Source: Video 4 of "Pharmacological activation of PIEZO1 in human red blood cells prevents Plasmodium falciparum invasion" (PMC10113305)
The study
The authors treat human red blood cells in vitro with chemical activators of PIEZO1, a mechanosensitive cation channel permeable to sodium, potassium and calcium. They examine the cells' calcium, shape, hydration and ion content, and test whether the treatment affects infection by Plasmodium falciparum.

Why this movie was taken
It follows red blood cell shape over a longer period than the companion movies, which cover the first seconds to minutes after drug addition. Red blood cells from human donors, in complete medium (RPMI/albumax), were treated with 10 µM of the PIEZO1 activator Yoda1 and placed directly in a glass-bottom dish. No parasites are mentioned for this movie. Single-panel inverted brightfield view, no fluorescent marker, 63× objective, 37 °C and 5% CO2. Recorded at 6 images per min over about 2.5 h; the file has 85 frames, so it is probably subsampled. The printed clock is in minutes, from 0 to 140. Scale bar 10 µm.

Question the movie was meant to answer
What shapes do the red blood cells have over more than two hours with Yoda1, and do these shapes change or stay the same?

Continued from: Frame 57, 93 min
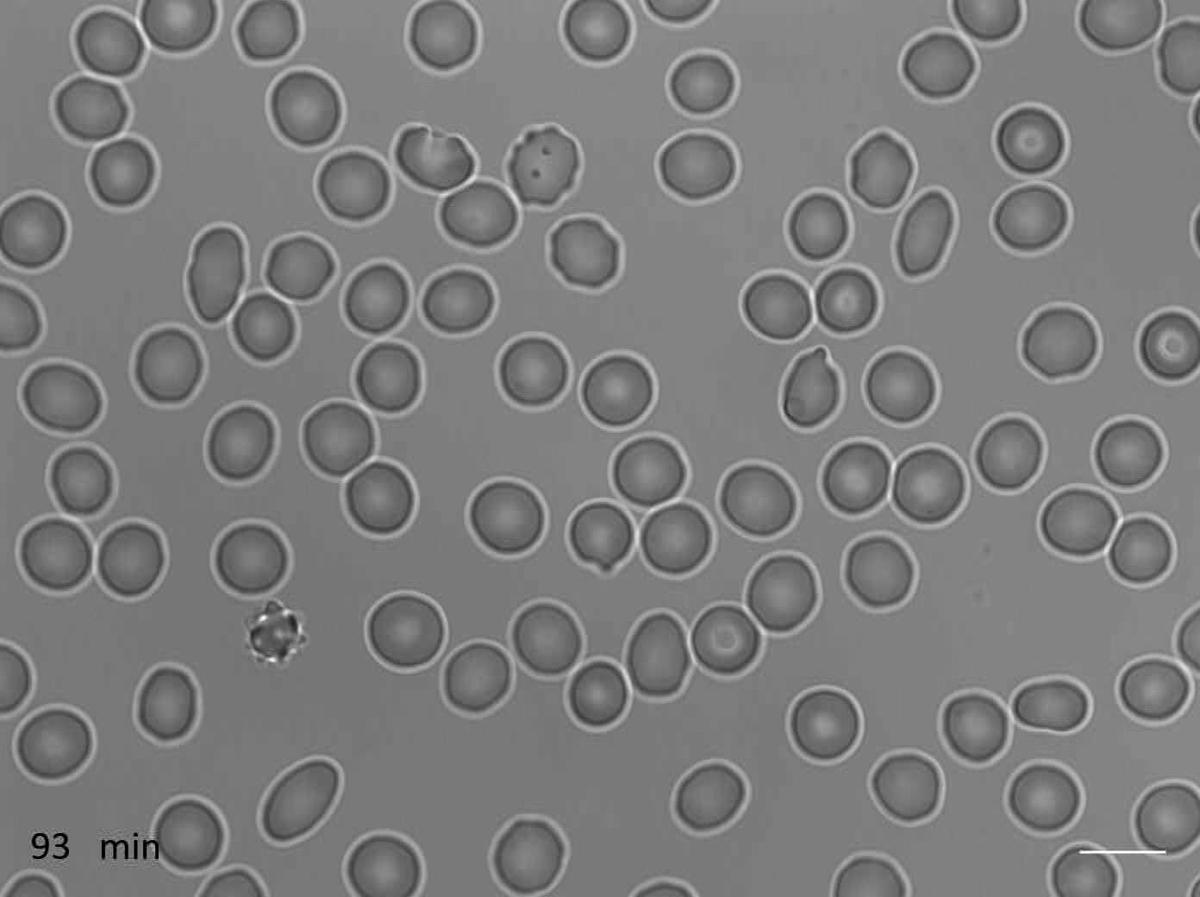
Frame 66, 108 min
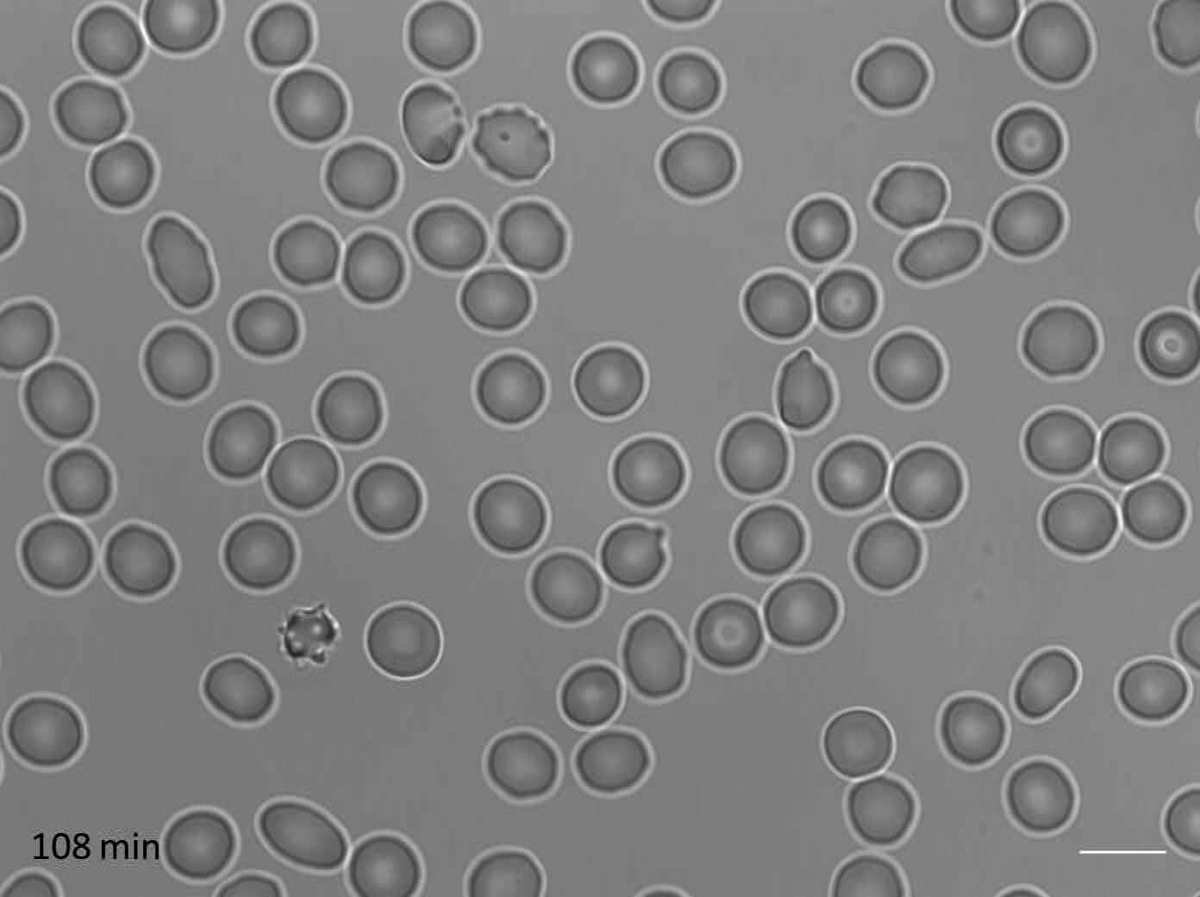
The red cell population stays in its recovered state: smooth cells repeatedly touch, shift and separate without re-crenating, so neither contact with neighbours nor continued incubation sets off a second visible response. Their brief groupings also suggest only weak adhesion.

Late recovery continues but is slowing. The formerly densely spiculated cell goes from two clear facial spots to one by about 97–98 min, and that last spot is still there ten minutes later with the scalloped rim. Its remaining bumps may need slow skeletal or lipid rearrangement, beyond recovery of calcium and water. Of the two blunt-cornered stragglers, one has become almost smooth while the other keeps its corners.

The small echinocyte remains compact with prominent knobs, and the edge-knob, notched and angular cells keep their defects. At about 102 min, two well-separated smooth cells first show thinner, sharper edges and a faint inner ring, each between one frame and the next and without obvious widening. Altered thickness or glass contact is possible, but so sudden a switch also fits a small change in height. No lysis is evident.

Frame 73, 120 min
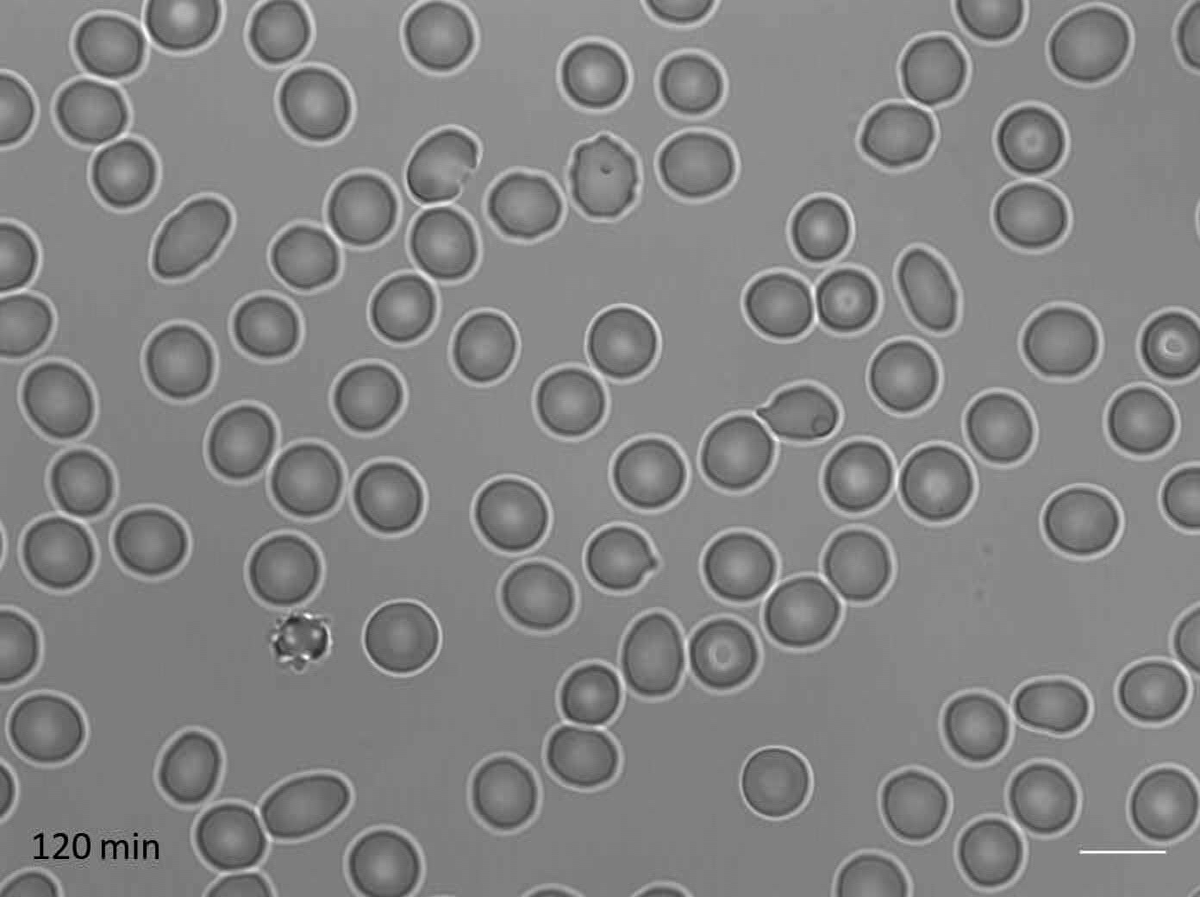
The red cell population is now close to a steady state. Nearly all cells stay smooth or only faintly scalloped two hours after recording began, with no visible second crenation or lysis. Round cells are still about 8 µm wide, the width they had at 20 min. If Yoda1 is still present, PIEZO1 activity is evidently no longer enough to disturb these shapes, probably because calcium extrusion and ion balance have caught up.

The formerly densely spiculated cell still carries its last facial spot, now for more than 20 minutes, and its rim bumps are at most slightly shallower. Its recovery has nearly stalled, as expected if lipid or skeletal rearrangement limits the final step.

The angular cell has a teardrop outline with one tip and, near its broad end, a small ring. Neither is new: the tip is what remains of its original end projections, and the ring occupies the place of a facial bump followed since about 20–25 min. When the cell turns at 112–117 min, tip and ring turn together, so both are fixed in its surface or just beneath it. A stuck bump, a pit or an internal vesicle could explain the ring.

The small echinocyte, the notch and the edge knob, now about 90 minutes old, persist. The sharp-edged cells have not become pale ghosts, so they retain haemoglobin.

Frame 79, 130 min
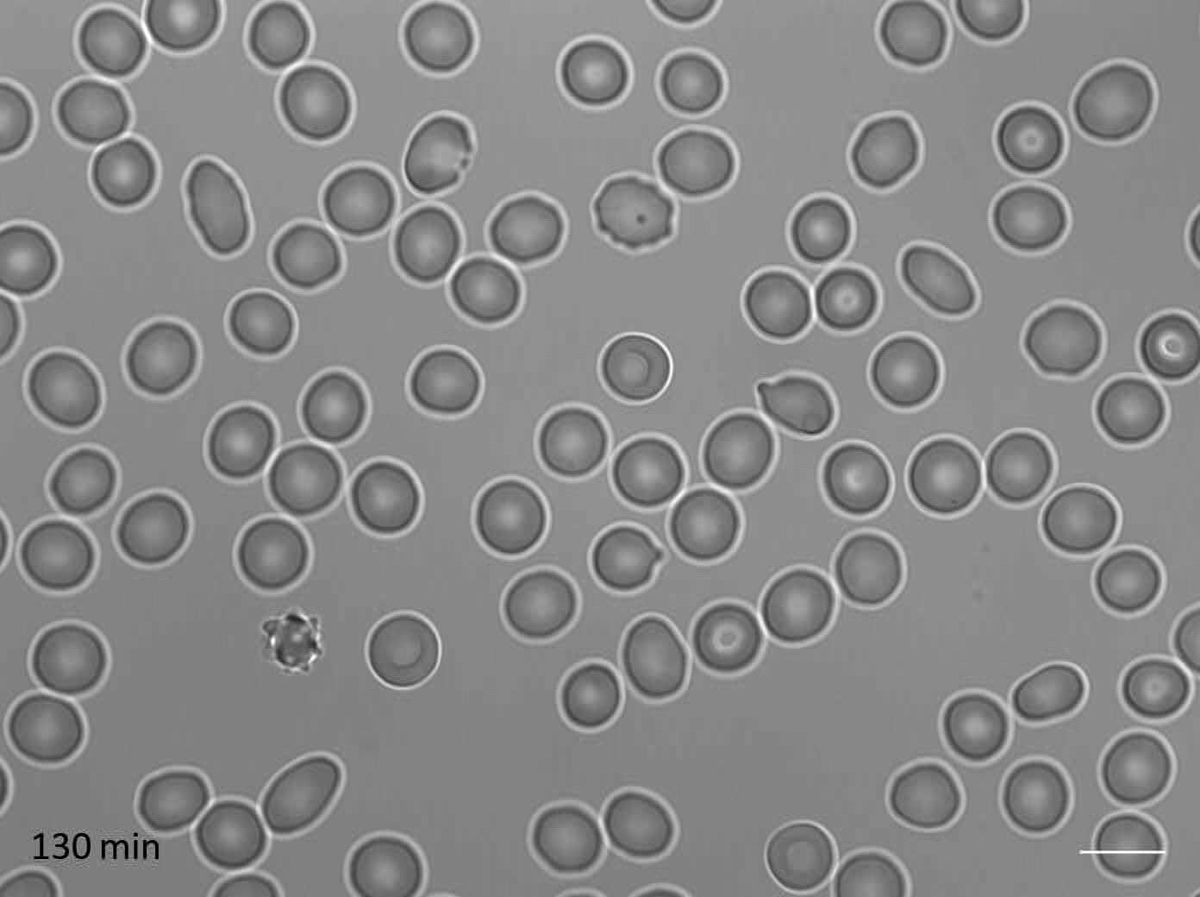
Most of the red cell population holds its recovered smooth shape, but a few cells are still changing. Three thin-edged cells show an inner ring: two have carried it since their edges sharpened near 102 min, and the third gains it at about 122 min. The ring probably marks the rim of a central dimple or shallow cup, with the cell near the disc or cup-shaped (stomatocyte) end of the shape range. A glass-contact boundary is an alternative, although one ringed cell drifts, so it is not firmly attached, and the third cell's ring fades and returns, so height or tilt contributes. Cell centres have brightened across the population, but outer edges have gained contrast too, so slow focus drift may explain that. None fades to a ghost, so haemoglobin is retained.

One broad smooth cell becomes clearly scalloped at 128 min, having been smooth at 127 min, and is only slightly angular at 130 min, too briefly to establish renewed crenation.

The scalloped cell keeps its facial spot, and the compact echinocyte, notch and edge knob persist. The teardrop cell also keeps its tip and its small ring, so both remain stable features.

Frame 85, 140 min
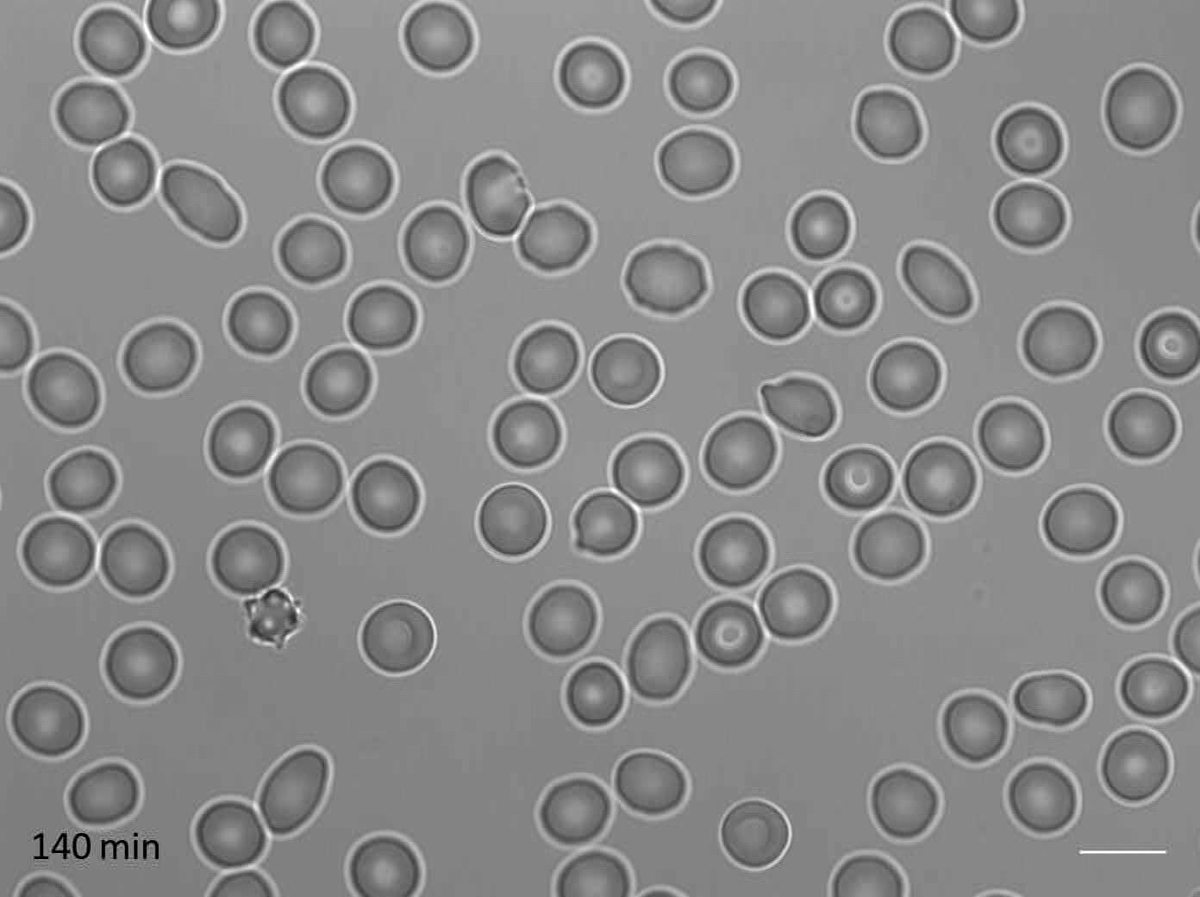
Red cell recovery reaches one of its last steps: the scalloped cell, whose facial spot had lasted more than 30 minutes, loses it between 132 and 133 min and does not show it again through 140 min. Its rim stays gently wavy. The final bump may have been reabsorbed abruptly once a local membrane-skeleton constraint gave way, correcting my view that recovery had nearly stalled, although the cell could have turned the spot toward the far side.

The broad cell that briefly looked scalloped is round again, so the population shows no renewed crenation. Another smooth cell becomes thin-edged at about 133 min, while an earlier one keeps its sharp edge but its inner ring fades. The ring is therefore not a reliable sign of a dimple or cup.

The compact echinocyte, notch, teardrop tip and edge knob persist, without visible lysis. Over the whole movie, Yoda1-treated cells mostly pass from echinocytes to stable, smooth, rounded or oval cells, leaving a few persistent exceptions.

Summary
Red cell shape reflects the balance between bilayer leaflets, spectrin-actin skeleton and ion and water content, which PIEZO1 can disturb by admitting calcium. At 0 min, nearly every cell is already an echinocyte. In other work, such calcium entry drives Gardos-mediated potassium and water loss (PMC4456639) and membrane rearrangement, so both probably contribute here. Spiculation peaks by about 5 min, as further cells settle, mostly already crenated. The first echinocytes smooth by 7–10 min. More than a third of cells are smooth or nearly so at 20 min, four in five at 38 min and over nine in ten at 57 min. Individual cells lose spicules stepwise: some in 3–6 min, stragglers over 20 min or more. Recovered round cells are about 8 µm wide and keep that width. Calcium pumping, falling channel activity or Yoda1 binding to Albumax could explain recovery; calcium, hydration and drug level were not measured. Smooth cells then remain stable to 140 min without visible lysis; one looked scalloped in a single frame at 128 min, then smoothed. A compact echinocyte and a few local defects persist.

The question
The shapes change, then stabilise. Cells start as echinocytes (0 min), become a mixed population (20 min), and by 75 min are nearly all smooth, rounded or oval, remaining so at 108 and 140 min. Settling and drift alter which cells are counted, but tracked cells recover too. The movie therefore answers the shape question clearly for most cells: echinocytosis under this treatment is largely transient. It answers only partly whether they become normal discs, because brightfield does not establish dimples. Centres brighten over time, but edges gain contrast too, so focus drift could explain this, and the inner rings proved unreliable. It cannot show restored calcium or hydration. Cause rests on the companion movies, where most vehicle-treated cells keep smooth outlines for 20 min and 5 µM Yoda1 crenates most cells within about a minute, though in a different chamber.

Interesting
Recovery is asynchronous: neighbours in one dish smooth tens of minutes apart, with small echinocytes often late. Cell age, PIEZO1 or Gardos activity, or calcium pumping could set the timing. The spread is certain, its cause a guess. Test with density-fractionated cells, single-cell calcium imaging and Gardos or calcium-pump inhibitors.

In at least two late responders, bumps clear from the face before the rim, which stays scalloped. Rim curvature may stabilise the last bumps. Confidence is moderate, because rotation or focus could hide facial bumps. Test with fast 3D membrane imaging and skeletal labels.

Some features outlast recovery: an edge knob alone from about 27 min, and the angular cell's tip and small ring, the ring sitting where a bump was seen from about 20–25 min. The compact echinocyte broadened at about 25–40 min, then drew back into a knobbed body, as if recovery began and failed. These could mark local skeletal detachment, membrane loss or severe dehydration. Persistence is well supported, mechanism uncertain. Test by imaging the same cells before Yoda1, then staining spectrin and exposed phosphatidylserine and measuring volume.

